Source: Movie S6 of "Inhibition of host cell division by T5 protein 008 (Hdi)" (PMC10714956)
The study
The authors study T5 gene 008 (hdi), whose product slows bacterial growth when made from a plasmid. They look for its target in the host and ask what the gene does during phage infection.

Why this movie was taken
It is one of three infection movies. Here E. coli K-12 with wild-type FtsZ tagged with mNeon is infected with T5Δhdi, a phage lacking the gene; the companion movies use wild-type T5 on the same bacteria or on bacteria with an altered FtsZ (F268V). Green is FtsZ, a cell division protein that assembles into a ring (Z ring) at the division site; the grey image shows the cell bodies (apparently phase contrast). Log-phase cells were mixed with about 20 phages per cell and spotted at once on an LB-agarose pad. Single panel, one image every 30 s for 20 min; printed clock in min:s. The scale bar is probably 5 µm, as in the matching figure.

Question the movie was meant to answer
What happens to the FtsZ rings over time in bacteria infected with phage lacking hdi?

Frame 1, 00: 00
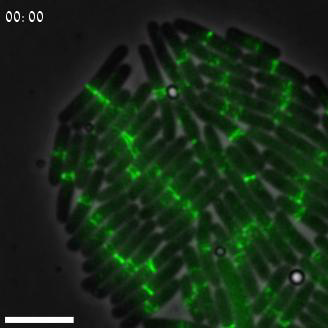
These are log-phase E. coli packed side by side, each building its division machinery. FtsZ, a tubulin relative, is known to assemble GTP-bound filaments that treadmill around midcell, with the Min system and nucleoid occlusion keeping them away from the poles and over the gap between segregating chromosomes. There they recruit the enzymes that build the septum, while subunits exchange continually with a cytoplasmic pool, so a ring can be lost within minutes if assembly is blocked.

T5 binds its outer-membrane receptor FhuA and injects its DNA in two steps, the first carrying the early genes that take over the host. This phage lacks hdi, so the movie asks whether infection still disturbs Z rings without that product, which the F268V companion suggests may act on FtsZ.

At the start, division is still set up normally: many cells carry FtsZ-mNeon as a sharp band or paired spots across midcell, the edge-on view of a ring, above a faint cytoplasmic pool. Patchier or absent bands probably reflect younger cells, or rings out of focus. One long cell holds bright, diffuse FtsZ without a clear ring, so cells already vary. Phage particles are not visible; adsorption has probably begun, but nothing here shows infection yet.

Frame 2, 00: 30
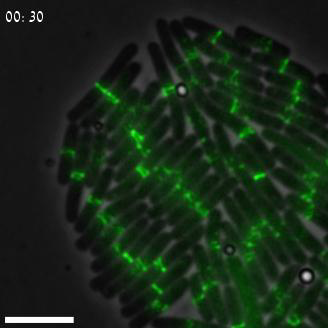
The cells are still keeping their division rings assembled. In other work, about half of a ring's FtsZ is exchanged with the cytoplasm in roughly ten seconds, so most subunits have probably been replaced since the last frame. Because the rings nevertheless remain at the same midcell sites, new filaments must be forming about as fast as old ones fall apart.

Within that stable pattern, FtsZ shifts a little: some smooth bands now look beaded, while a patchy site in the upper part of the colony looks like a crisper band. Treadmilling filament clusters could do this, since at about 30 nm/s they would cover roughly a micrometre between frames, but the whole field also moved, so a slight focus change could contribute.

The long cell still holds diffuse FtsZ without a clear ring. No cell shows ring loss or lysis, as expected if phages are only beginning to adsorb and inject DNA.

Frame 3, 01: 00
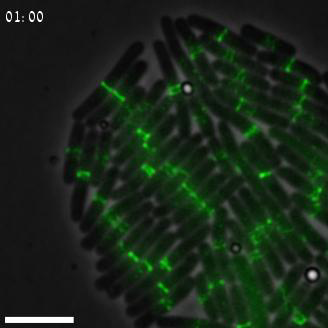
The cells are still maintaining their Z rings one minute in, and FtsZ is rearranging within each division site rather than leaving it. In the central row of side-by-side cells, midcell FtsZ that looked beaded has become a more continuous line, while a nearby bright cluster has resolved into separate spots. Opposite changes in neighbouring cells argue against general disassembly, and fit filament clusters shifting around each ring, though a small focus change could add to this. One cell near the top shows FtsZ as two close parallel strands, perhaps a tilted ring or filaments not yet condensed into one band.

T5's first-step DNA is known to enter first, and its pre-early genes then begin degrading host DNA within minutes, before the rest of the genome follows. Some cells may have reached that stage, but their shape and FtsZ do not reveal it. The long cell remains diffuse, so its state is not a new response.

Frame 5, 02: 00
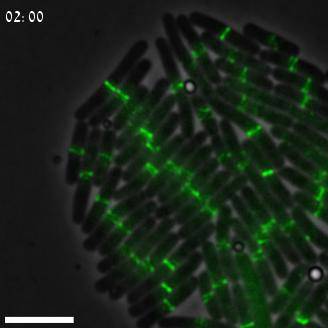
The cells are still assembling Z rings two minutes after mixing, with some sites gaining order as others lose it. In two cells at the left edge, scattered midcell FtsZ has drawn into recognisable bands, while the ring of the long cell between them has begun to dim. A broad, beaded ring in the right half of the colony has tightened into a narrow bar. Bundling and crosslinking of filaments by partners such as ZapA is known to condense FtsZ this way, though focus may add to the sharpening. Meanwhile, a pair of rings near the lower left edge has become fainter and patchier, too briefly to call disassembly.

The two parallel strands near the top merged into one loose patch within 30 s, while another upper cell's single band now looks double, so this state appears reversible.

Gene 008 probably lies on T5's first-step DNA, so wild-type phage could start making Hdi around now. Here that product is absent, and no colony-wide FtsZ loss or lysis is visible.

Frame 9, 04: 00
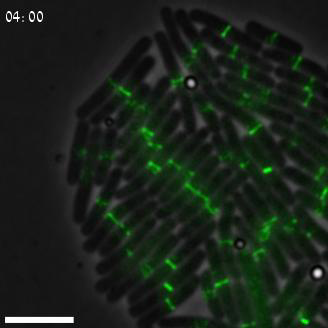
Ring stability is now diverging between cells: a few are losing FtsZ from midcell while most keep or tighten their rings. At the left edge, the two bands that had just formed loosen into dim patches, and the long cell between them loses a well-formed ring it had held since the start. The pair near the lower left edge has also broken up into haze and a loose patch. In the outermost upper-left cell, a bright ring drops to about a quarter of its signal between 3:00 and 3:30, although its neighbour keeps much of its own. These cells show no obvious constriction, so completed division is an unlikely cause. More probably, filaments there are falling apart or dispersing faster than they rebuild; bleaching would have dimmed the neighbours too.

Over the same period, the central row condenses into a thinner, sharper line and several upper cells form narrower bars, so FtsZ assembly still works across the colony. A focus change around 3:30 may exaggerate both trends.

Early infection could have destabilised the fading rings, but in uninfected E. coli FtsZ assemblies also appear and disappear before a persistent ring forms (PMC9426451). Without Hdi, any phage effect would need another cause, such as host DNA breakdown or stress. No lysis is visible.

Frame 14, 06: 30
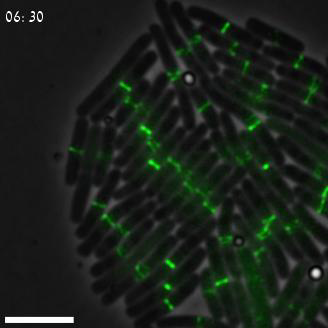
Without Hdi, the phage-exposed cells are still building Z rings and probably completing divisions more than six minutes in. The outermost left-edge cell gathers its dim midcell patch into a crisp band by about 5:30 and keeps it, so the fading described at 4:00 was at least partly reversible rather than the start of ring collapse. The long cell beside it, however, stays without a ring. A cell in the upper centre also tightens its loose patch into a band. Enough polymerisable FtsZ, and the partners that bundle it, must therefore remain available.

In the right half, one short, bright ring shrinks to a compact spot without dispersing, as expected if the septum is closing, though the envelope's inward growth is not resolved.

Two cells do lose FtsZ from midcell: the outermost upper-left cell, and an upper-right cell at the colony edge whose band fades gradually. Late septation could release FtsZ this way, but without clear constriction, infection-related disassembly remains possible. The central row turns more beaded yet stays in place, and no cell lyses.

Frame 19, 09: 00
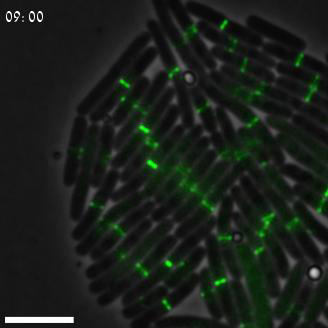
Infected cells are still finishing divisions and reusing FtsZ nine minutes in, while other division sites lose their order. The compact spot in the right half fades out by about 7:30, as expected when a closing ring releases its FtsZ. At the lower edge, another shrinking spot disappears and the cell now looks like two daughters. One has faint new FtsZ near its middle, perhaps an early ring built from recycled subunits.

Assembly continues elsewhere: two loose patches, one lower left and one upper centre, tighten into bars. In contrast, the upper end of the central row dissolves abruptly into haze by 7:00 and stays hazy after neighbouring rings sharpen again, so defocus alone is unlikely. A bright lower-left ring also disperses. Host takeover could be destabilising these sites without Hdi, but unresolved septation remains possible.

The outermost left-edge band described as kept at 6:30 has since flickered and faded. No cell has lysed.

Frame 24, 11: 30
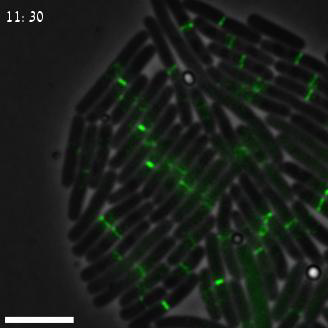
The cells are still dividing without Hdi at 11:30, but sites that are not visibly closing are losing FtsZ more often. At the lower edge, another compact spot fades out by about 11:00, leaving two daughters, each with faint FtsZ near its middle. A neighbouring daughter has gathered its earlier faint FtsZ into a narrow band, so recycled subunits probably still assemble. Two bright rings above the central row also shorten, consistent with closing septa.

In contrast, a crisp ring in a long upper-right cell vanishes within 30 s, a lower-left ring is gone by 10:00, and the lower end of the central row turns hazy. None of these cells visibly separates, so their filaments have probably dispersed. A ring condensing right beside the lost lower-left one argues against a colony-wide block. Uneven infection or cell-cycle stage could explain the split.

The outermost upper-left cell regains FtsZ at midcell, making the septation considered at 6:30 unlikely. No cell has lysed.

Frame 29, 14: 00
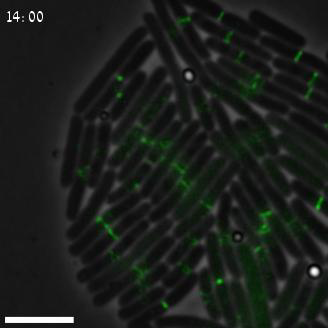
Cells that had begun closing their septa are finishing division, while at least two elongated cells lose their rings without dividing. The two shortened rings above the central row shrink to spots and fade by 14:00, and boundaries now separate the daughters. Patchy FtsZ appears within these daughters, probably recycled subunits starting to reassemble. Three more rings, in the upper left, lower right and at the lower edge, contract towards compact spots, so septal wall synthesis apparently continues during infection.

By contrast, a long cell near the top loses its midcell band between 12:00 and 13:00 yet remains undivided. The outermost upper-left cell also loses the FtsZ it had regained, so that recovery was temporary. Several upper-right rings persist, arguing against general depolymerisation. Division may therefore depend on how far each septum had progressed, with early rings more easily lost; phage takeover without Hdi could contribute, but ordinary ring turnover remains possible. No cell has lysed.

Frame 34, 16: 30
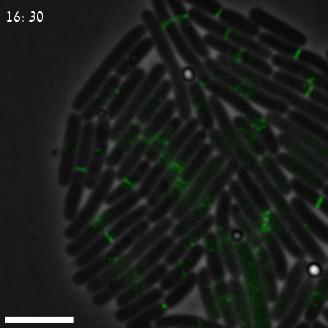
Cells without Hdi are still finishing divisions and building new Z rings at 16:30. Compact FtsZ spots in the upper left and lower right fade by about 15:00, and boundaries now separate the daughters. The lower-edge spot is smaller and dimmer but remains, probably a nearly closed septum.

New assembly is clear. In a short cell left of the central row, FtsZ grows from a faint spot into a strong midcell band. At the left edge, a loose patch tightens into a line in the long cell that had lost its ring by 4:00, so a lost ring can be rebuilt about ten minutes later. This weakens my suggestion that early rings are simply lost. A long cell near the top also gains a band after 14:00; its neighbour across a gap, which lost its ring by 13:00, stays empty.

Some rings still disperse: one of the lower-left pair turns hazy while its partner persists, and an upper-right cluster loosens within 30 s. Focus may exaggerate this. Phage takeover has thus not caused general FtsZ collapse, though infection of individual cells is unproven. None has lysed.

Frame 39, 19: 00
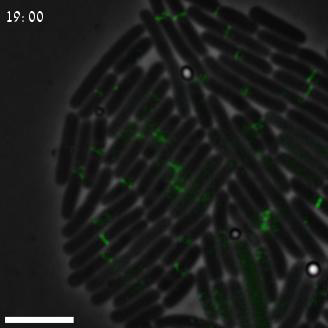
The cells without Hdi are still completing divisions and assembling Z rings at 19:00. The nearly closed lower-edge site loses its last FtsZ by about 18:00. A bright upper-right ring shortens, then is gone by 18:30 where a boundary separates two cells, as expected when a finished septum releases its FtsZ.

FtsZ also keeps condensing at new or weakened sites. A loose upper-centre patch narrows into a small band, a short lower cell gathers haze into a thin band by 19:00, and the hazy member of the lower-left pair regains a band by 18:30, so its dispersal was reversible. In the left-edge group the two trends sit side by side: the newly rebuilt line breaks into spots by 18:00 without the cell dividing, while its inner neighbour draws a faint spot into a band by 17:30 and keeps it, dimmer, at 19:00.

Many rings dim together in the last 30 s, probably through focus rather than synchronous disassembly. FtsZ thus remains able to polymerise late in the movie, which is consistent with Hdi being needed for general ring loss, though that requires the wild-type T5 comparison. No cell has lysed.

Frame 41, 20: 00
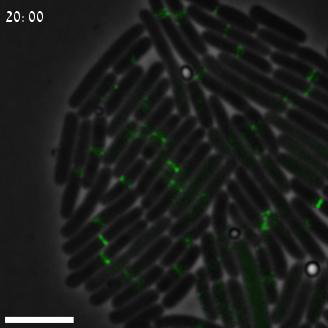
The cells are still assembling Z rings at 20:00, the end of the movie. Several rings that dimmed at 19:00 sharpen again, which supports defocus as the cause, but individual sites also change separately. In the lower-left pair, the member that had been hazy condenses in two steps into a band nearly as strong as its partner's. In the central row, the upper ring tightens by 19:30 while the lower one loosens first, then regains distinct spots. Near the lower edge, faint FtsZ gathers at a site that was almost empty.

Other sites weaken: a loose patch in a long upper-right cell disperses without visible division, and a nearby cluster shrinks to a small spot.

Polymerisable FtsZ therefore remains available, with local turnover rather than colony-wide ring loss. This fits Hdi being needed for general disassembly, pending the wild-type T5 comparison and proof that these cells are infected. No cell has lysed, as expected, since T5 lysis typically takes longer than 20 min.

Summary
In dividing E. coli, FtsZ filaments exchange continually with a cytoplasmic pool, forming a midcell ring that recruits septum-building enzymes. At 00:00 many cells hold bands or patches of FtsZ at midcell. Until 02:00 these sites rearrange but mostly persist, while T5 is presumably adsorbing and injecting DNA.

From about 03:00 the cells diverge. In some, the ring shrinks to a compact spot and vanishes as a boundary separates two daughters (about 07:30–09:00, 11:00, 14:00–15:00 and 18:00–18:30), so constriction can finish without Hdi. FtsZ then often regathers in the daughters, probably including recycled subunits.

In others, FtsZ disperses without division. The outermost upper-left cell fades after 03:00, regains faint FtsZ by 11:30, loses it by 14:00 and stays undivided at 20:00. Other lost bands do return: a long left-edge cell that loses its ring by 04:00 rebuilds one by about 15:30, and one of the lower-left pair disperses and recovers.

By 20:00 the rings are much dimmer than at the start, but several remain and some are still condensing. No cell has lysed.

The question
In bacteria exposed to T5Δhdi, Z rings are not lost across the colony. With a correction for bleaching taken from the uninfected companion (Movie S1, control plasmid), a rough count of midcell FtsZ assemblies stays between about 40 and 60 throughout. The same count in the wild-type T5 companion (Movie S5) falls from about 46 to 25 by 03:00–04:00 and about 20 by 07:00. With wild-type T5 on F268V bacteria (Movie S7) rings persist past 08:00, then become more irregular. Early, widespread ring loss therefore needs both Hdi and FtsZ that it can act on.

The strong dimming here is not by itself ring loss, since the uninfected colony fades about as much over the same number of exposures. FtsZ is still not wholly undisturbed, because individual rings disperse in undivided cells, but similar turnover occurs without phage. Nothing marks individual cells as infected, and the count includes loose patches.

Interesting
First, the cells divide but barely lengthen. Three undivided edge cells gain 3–17% from 02:00 to 20:00, and three cells exposed to wild-type T5 gain 4–21%, whereas three uninfected cells gain about 50% in 16 min. Infection probably slows growth whether or not Hdi is made, which also suggests that the phage is acting here, and division without growth would leave shorter daughters. The samples are small and the uninfected cells came from a separate experiment. Labelled phage DNA on one shared pad would test this.

Second, constricting rings usually finish, whereas some unconstricted rings disperse, sometimes reversibly. Septal progress may protect division from phage takeover. This is tentative, because ordinary turnover could explain it. Ring fate could be scored against a septal-synthesis label, with and without phage.

Third, one long cell keeps bright, diffuse FtsZ from the start, dimming later without a clear ring. It may contain an assembly inhibitor such as SOS-induced SulA, or be damaged. This is a guess from one cell; an SOS reporter and a sulA deletion would test it.

